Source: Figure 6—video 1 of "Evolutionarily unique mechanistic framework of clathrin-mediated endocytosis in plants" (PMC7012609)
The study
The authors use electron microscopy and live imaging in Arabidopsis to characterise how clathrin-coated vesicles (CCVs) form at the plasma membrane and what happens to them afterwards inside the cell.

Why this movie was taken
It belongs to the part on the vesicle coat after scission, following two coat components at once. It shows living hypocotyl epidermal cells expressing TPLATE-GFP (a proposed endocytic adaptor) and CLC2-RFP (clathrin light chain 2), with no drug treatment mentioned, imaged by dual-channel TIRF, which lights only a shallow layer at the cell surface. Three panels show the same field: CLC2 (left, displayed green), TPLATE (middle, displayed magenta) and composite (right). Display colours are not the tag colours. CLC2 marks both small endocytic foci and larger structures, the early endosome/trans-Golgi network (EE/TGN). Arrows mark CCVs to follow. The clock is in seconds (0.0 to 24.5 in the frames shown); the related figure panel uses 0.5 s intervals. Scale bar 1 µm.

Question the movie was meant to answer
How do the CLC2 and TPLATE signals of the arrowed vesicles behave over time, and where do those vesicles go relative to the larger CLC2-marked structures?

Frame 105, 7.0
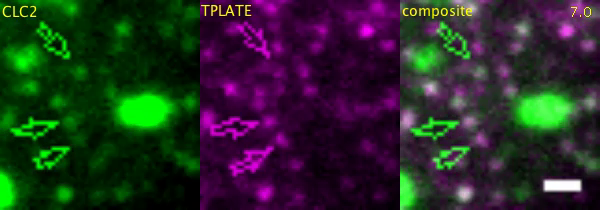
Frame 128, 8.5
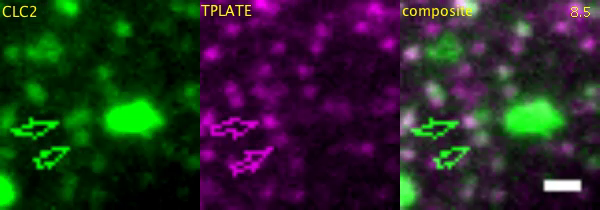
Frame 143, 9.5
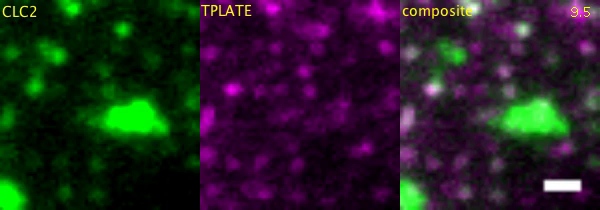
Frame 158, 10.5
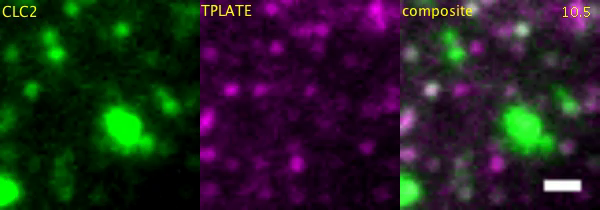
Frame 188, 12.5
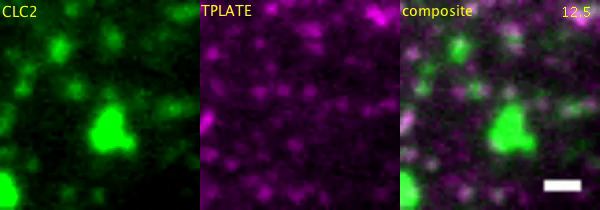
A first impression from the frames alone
A small clathrin-rich body travels to the EE/TGN over about 9 s and seems to be taken in as the EE/TGN sheds another element. The earlier notes describe this body in pieces. Joined up, they suggest one path. It appears near 7.0 s, lingers while spreading, splitting into two lobes and condensing until about 13 s, then moves steadily toward the EE/TGN (roughly 1.8 µm net by 16.0 s). It becomes a sheet and arm on the EE/TGN flank at 16.5-17.5 s and can no longer be distinguished at 18.0 s. In the same window (15.5-17.0 s) the EE/TGN releases a rounded body on its opposite side. Inference: gain on one side and loss on the other could be linked membrane exchange, or both could follow one actin or streaming event. Identity through its shape changes is plausible but not certain, and part of the arm may have sunk or detached.

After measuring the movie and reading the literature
Clathrin body meets endosome; uptake not shown
In one event in one movie, a small clathrin-marked body drifts to a larger endosome/trans-Golgi body and smears along its side, but the larger body had already begun to split before contact, and whether the smear merged, slid past or sank could not be tested.

The question needs three tests this file cannot give: a membrane or actin marker, unsaturated or z-resolved signal, and many events to test coupling. What follows is 1 event in 1 movie.

The trans-Golgi network of plant cells doubles as the early endosome and sheds pieces. The first reader proposed that a small clathrin-rich body travels to one and is taken in while it sheds another element.

The approach is real. Of 375 frames, 50 are distinct time points. A CLC2 body absent at 6.5 s is present at 7.0 s, two-lobed near 10 s, and can be linked to 16.0 s in steps of at most 0.48 um. From 13 s its distance to the EE/TGN falls from 2.85 to 1.16 um. Early on it has no TPLATE above its surroundings. Later it crosses fixed TPLATE foci, so colour and identity become less secure.

Two parts do not hold as written. Order: the EE/TGN is already stretched at 15.0 s and split by 15.5 s, when the small body is still separate and 1.56 um away. The split conserves measured mass within 5%. A strand still linked the parts at 16.5 s, so a later influence is not excluded. Uptake: the arm slides down the EE/TGN flank and vanishes at 18.0 s. The EE/TGN then measures about 13% more, roughly a third of the body's signal, while a looser total falls. Clipping and uncorrected bleaching could hide a larger gain. A fleck appears 0.7 um beyond the arm tip, but it holds about a fifth of the body, is clear at one time point, and the next site on its path overlaps a fixed focus. It does not prove passing by. An earlier join at 4-6 s gives an obvious gain, too large to be the partner alone.

The best reading, an inference at about 50%, is contact or overlap during shared transport beside an organelle that was separating anyway. Against uniform transport, the EE/TGN core moved up at 15.5-16.0 s. Fusion and sinking remain open.

The source prints 7.0-10.0 s of this field (Figure 6B) with the body visible but unmentioned, and stops before the encounter. Its text covers vesicle pick-up and endosome movement. The nearest paper opened, PMC7997971, describes release and fragmentation of clathrin-bearing TGN pieces. In other movies bodies seem to join or part in 2 of 5, and coupled exchange was identified in 0 of 5, by eye only. What is left as new is small: one record of contact with an already splitting EE/TGN.

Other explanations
1. True uptake/fusion, unrelated to the release (about 27%). For: contact, loss of the arm within 0.5 s, and a 13% EE/TGN rise that clipping and uncorrected bleaching could understate. Against: rise is about a third of the body's mass; loose total falls.
2. Linked membrane exchange (about 4%). For: both within about 2 s; a CLC2 strand still links EE/TGN and released body at 16.5 s. Against: split precedes contact by at least 0.5 s; one event.
3. Sinking below the TIRF layer, or different objects joined into one track (about 19%). For: abrupt appearance at 7.0 s, shape break-up at 16-17 s, larger step at 16.0-16.5 s, crossing of fixed foci that keep CLC2. Against: small steps and no similar-sized competitor before 15.5 s.
4. Display artefact: frame duplication, clock misreading and clipping are real but cannot create the approach; fixed TPLATE foci stay in place, so stage drift is not the cause.

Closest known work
Nearest opened: PMC7997971 (passages), Arabidopsis root, 4D super-resolution. Same: CLC2-labelled parts of the TGN detach as independent TGN / clathrin clusters and later split and fragment. Differs: tissue, microscope, membrane markers, slower frames in the series read (3-6 s); the passages describe release, not arrival.
PMC7012609 (source, opened): CCVs collected by EE/TGN, EE/TGN moving on actin. Differs: CCVs, not a larger TPLATE-poor body.
PMC6294250 (abstract in search only, a check, not opened): TGN subpopulation; not a test.
Seven searches showed no paired arrival and release on plant EE/TGN; title/abstract words only.
Left as new: one 0.5 s TIRF record of a small CLC2 body contacting an EE/TGN that was already splitting.

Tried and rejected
Watershed mass of the EE/TGN: fragments the clipped plateau; replaced by threshold components. Unsaturated EE/TGN signal in the composite: its green also reaches 255. Phase correlation on TPLATE for drift: unstable (one outlier of -19 px); replaced by fixed foci. Early join as a clean mass control: gain exceeds partner's mass. Fleck as proof that the body passed by: one clear time point, next site overlaps a fixed focus. Coupling statistics: impossible from one event.

